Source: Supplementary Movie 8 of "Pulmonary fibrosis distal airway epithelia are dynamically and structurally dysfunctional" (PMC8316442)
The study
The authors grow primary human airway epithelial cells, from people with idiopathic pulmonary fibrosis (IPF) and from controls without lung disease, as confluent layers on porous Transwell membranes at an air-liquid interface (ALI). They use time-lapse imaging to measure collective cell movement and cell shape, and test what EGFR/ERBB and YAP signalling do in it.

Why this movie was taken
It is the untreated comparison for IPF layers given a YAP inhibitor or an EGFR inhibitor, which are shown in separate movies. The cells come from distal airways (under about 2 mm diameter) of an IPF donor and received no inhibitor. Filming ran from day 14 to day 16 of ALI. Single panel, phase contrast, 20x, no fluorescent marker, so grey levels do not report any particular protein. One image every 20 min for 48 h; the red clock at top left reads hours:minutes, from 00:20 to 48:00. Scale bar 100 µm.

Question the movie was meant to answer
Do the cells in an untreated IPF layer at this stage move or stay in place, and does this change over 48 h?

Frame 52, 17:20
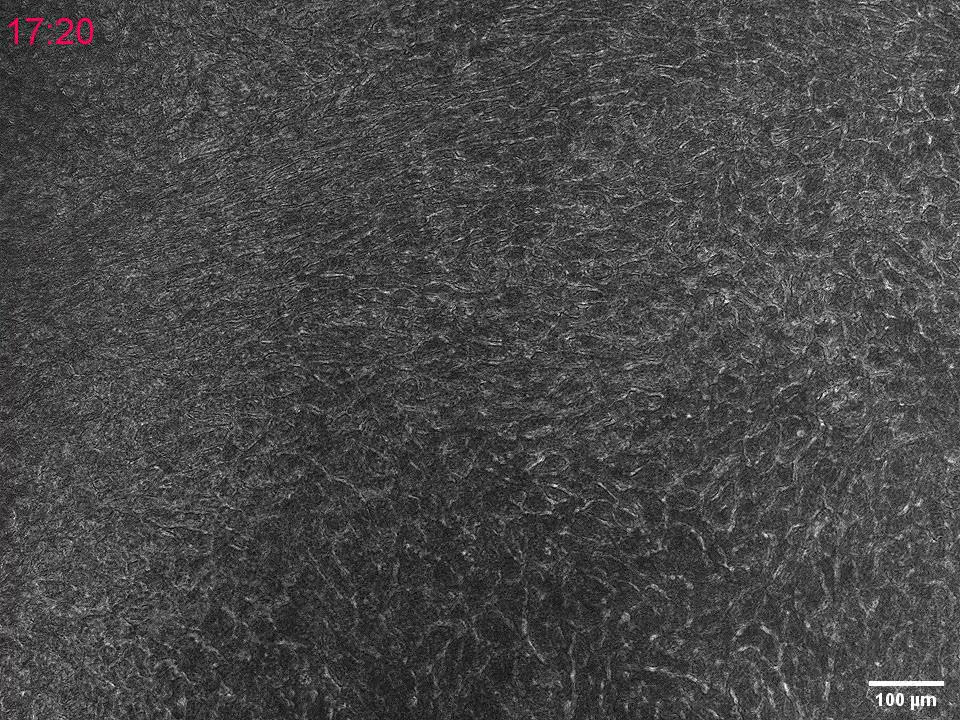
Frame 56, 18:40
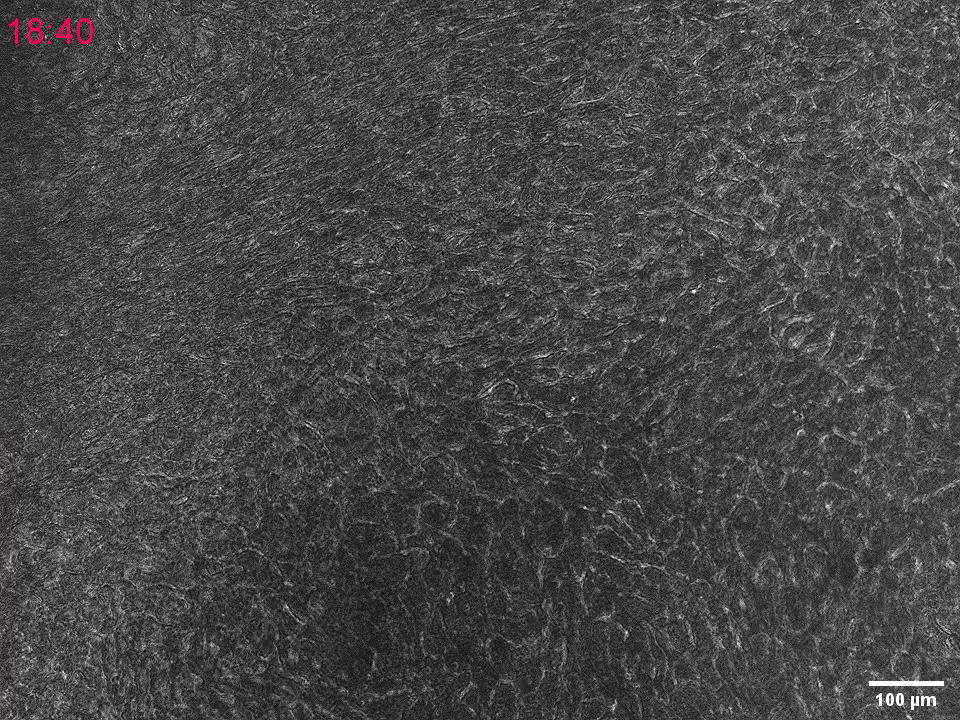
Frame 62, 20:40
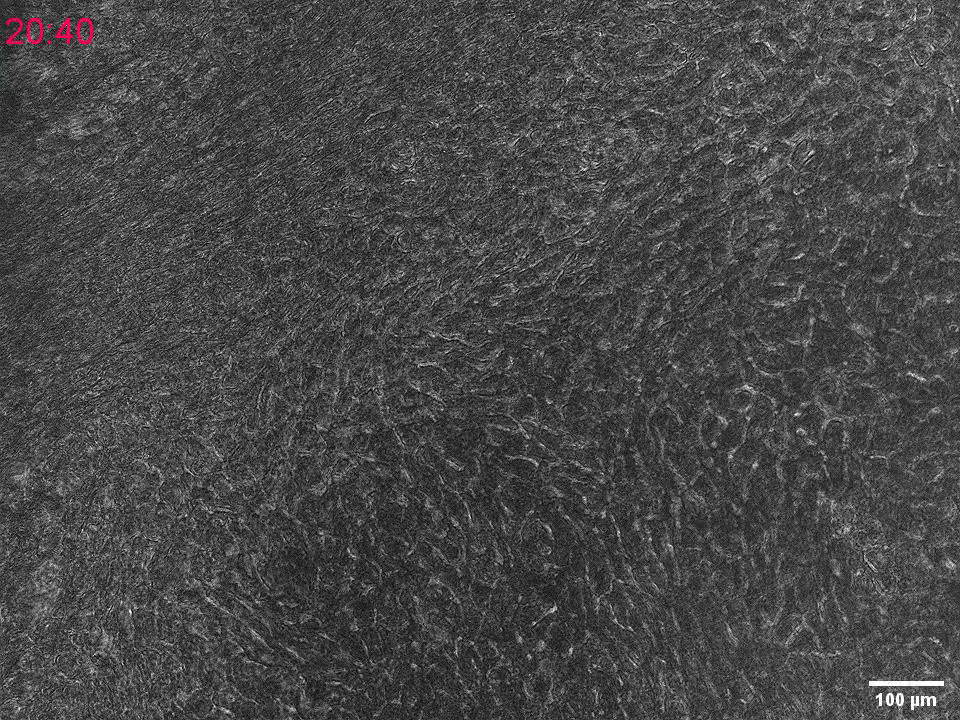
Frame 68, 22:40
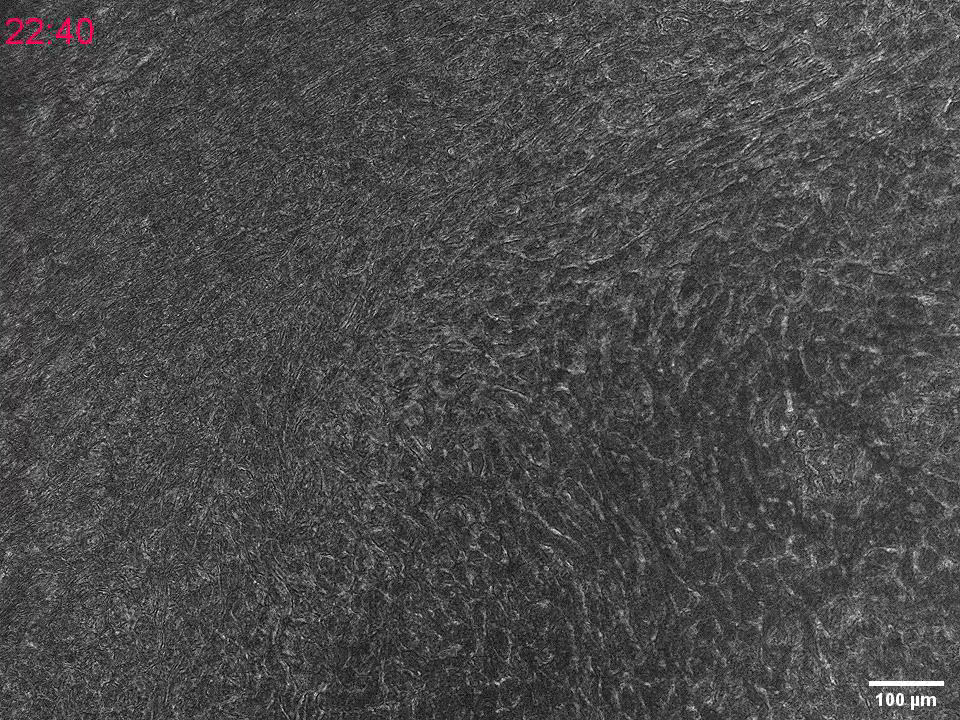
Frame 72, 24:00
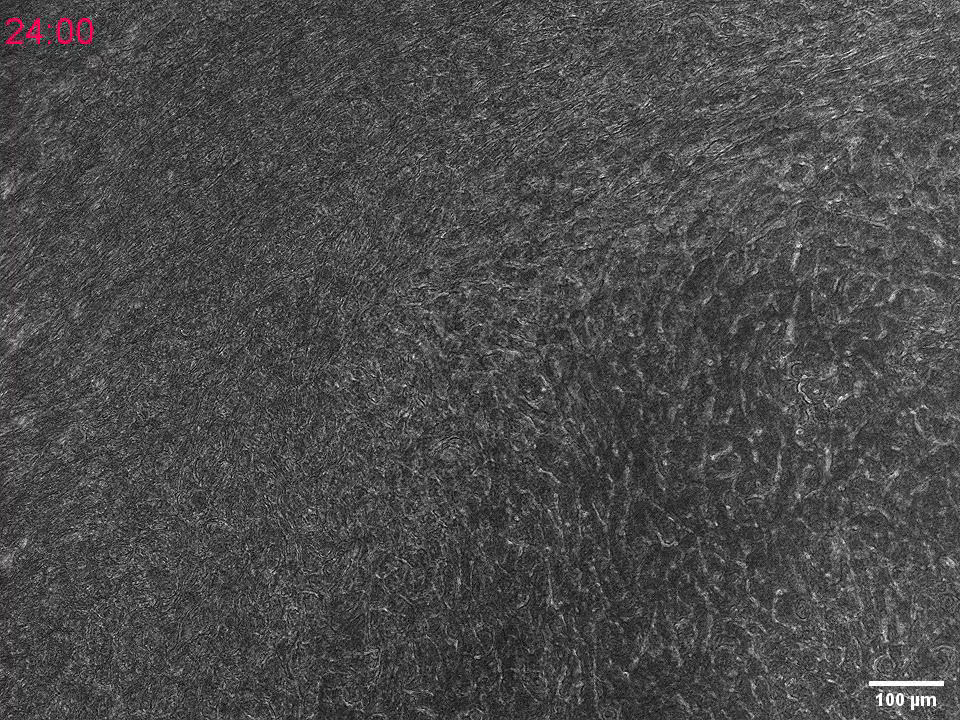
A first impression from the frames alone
Cells seem to cross a near-stationary front where their shape and orientation change. Seen: between about 18:00 and 23:20 the front edge of the steep, clearly bordered region stays at nearly the same depth in the field. The notes measure tissue there moving forward at about 65-75 µm per hour, enough to carry a material boundary a few hundred µm. From 14:20 to 16:20, by contrast, the front advanced roughly with the tissue. Inference: cells may pass through a standing transition, like traffic meeting a slow zone, and be shortened along the flow, turned and packed as they cross it. The convergent kink noted at 20:40 fits this. The front would then be a property of the flow, not a border between two cell populations. The positions are my estimates by eye from the contact sheets, and a fixed optical zone could imitate part of the effect.

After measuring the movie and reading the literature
Moving cells turn while crossing a slow front
In one film of a flowing airway-cell layer from a patient with lung fibrosis, a line where cell direction changes crept at about 40% of the tissue's speed, so patches of tissue passed through it and changed direction, in good part as the bent flow would deform them.

Not done, and needed for a firm claim: following single cells, counting cells, a membrane label, a shifted stage, and a search for the same front in other movies.

Untreated IPF airway cells here flow as one sheet, upward in the image, for 48 h. The first reader saw a line, between 18:00 and 23:20, where steep, broad cells give way to oblique, fine ones, and thought tissue moved through it.

The line is real: texture direction switches along it from frame 54 to 70. Carried forward with the measured flow, it should have risen 215-223 px; it rose 87-92 px. It is slow, not stationary. An earlier measurement gave a smaller lag, short intervals are erratic, and co-motion before the event was seen in only 1 of 4 bands.

Tissue therefore passes through. Of four patches followed from below the line, two of four ended in the new '/' direction and two near vertical. The flow is kinked there, up-left below and up-right above. Ellipses deformed only by the measured flow end within about 16 degrees of what is seen in 4 of 5 patches, one of them from before the event; patch B misses by 20-24 and fits badly midway, as does C. Over the whole movie, texture change follows strain at r=0.62, time-shifted nulls within 0.18; about half the variance is unexplained. Two other moving layers give 0.53 and 0.63; three nearly still layers give 0.09 or less and cannot test it.

The best reading (about 70%) is that this front belongs to the flow and its recent strain, not to a border between two populations. What bends the flow, and whether cells also turn actively, is untested. 'Packed' is only suggested, by PIV area loss of 19-33% and finer texture. Brightness depends on position, so part of the dark-zone look may be optical. The front is not typical: in this movie the orientation pattern as a whole is better carried with tissue (0.84) than fixed in place (0.72).

Units: the printed bar gives 1.333 um per pixel, Methods 0.755. The latter gives 26-42 um/h, nearer Fig 3a. Ratios stand.

Figs 1 and 3, text passages and supplements by keyword show speed and shape but no orientation, strain or front; Fig 2, Fig 4 and supplementary figure pages were not viewed. Aligned packs in unjammed human airway layers are known (PMC7542457). New here is one front timed against its own material line.

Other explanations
1. Active turning of cells that adds to or drives the flow (about 13%). For: patch B mid-track turn is not given by passive strain; half the variance is unexplained. Against: endpoints of 4 of 5 patches fit strain alone. Texture matches velocity 3-4 h earlier best, but weakly (0.22), and fits either. 2. Border between two cell populations carried by tissue (about 8%). For: the coarse/fine difference partly follows material lines and a check gives little lag at 54-58. Against: front lags by 123-134 px over 54-70, and followed patches change direction and coarseness. 3. Fixed optical zone (about 5%). For: brightness of followed patches rises with position, 60 to 77 grey levels, so part of the dark-zone look may be optical. Against: the front moves about 90 px, and orientation at a fixed place goes 165 to 112 deg. 4. PIV aperture bias (about 4%). Against: motion near the front lies largely along the texture, where bias would put it across; non-moving layers give 0.0-0.2 px/frame. Not excluded by an independent tracker.

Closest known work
Nearest opened: PMC7542457 (passages). Same: unjammed primary human bronchial layers, aligned packs of cells and of motion. Differs: in the passages read, packs are sized per time point; pack edges are not followed and shape change is not compared with tissue strain. Left as new: one orientation front timed against its own material line, and the strain-texture link in three moving layers. Abstracts only: PMC4811803 (tissue strain split into shape change, rearrangement, division in Drosophila: same idea, other tissue); PMC5990758 (velocity waves running backwards in migrating monolayers, so patterns not carried by cells are known); PMC7075903 (swirls in confluent layers); PMC7026004 and PMC10151827 (unjamming and elongation in bronchial cells).

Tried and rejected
Stationary front: rejected, it moves at about 40% of tissue speed. A check had x and y swapped in the step and is discarded; a check repeats it. Thin-rod affine turning gave only +8 deg for patch A and was replaced by finite aspect ratio. Column step detector is unstable; advected contour used instead. First parallel job ran out of memory. Front/tissue speed slopes of 0.69-0.77 in steep-gradient zones of moving movies are not used as proof: gradient noise lowers such slopes, and 0.72 in this movie means most steep zones nearly follow the tissue, so the slow front is not typical. Pattern correlation after 2 h is higher carried with tissue (0.84) than at fixed place (0.72) in this movie, also against a generally standing pattern. Correction to my first version: patch B predicted 53/57 deg, not 50/53.

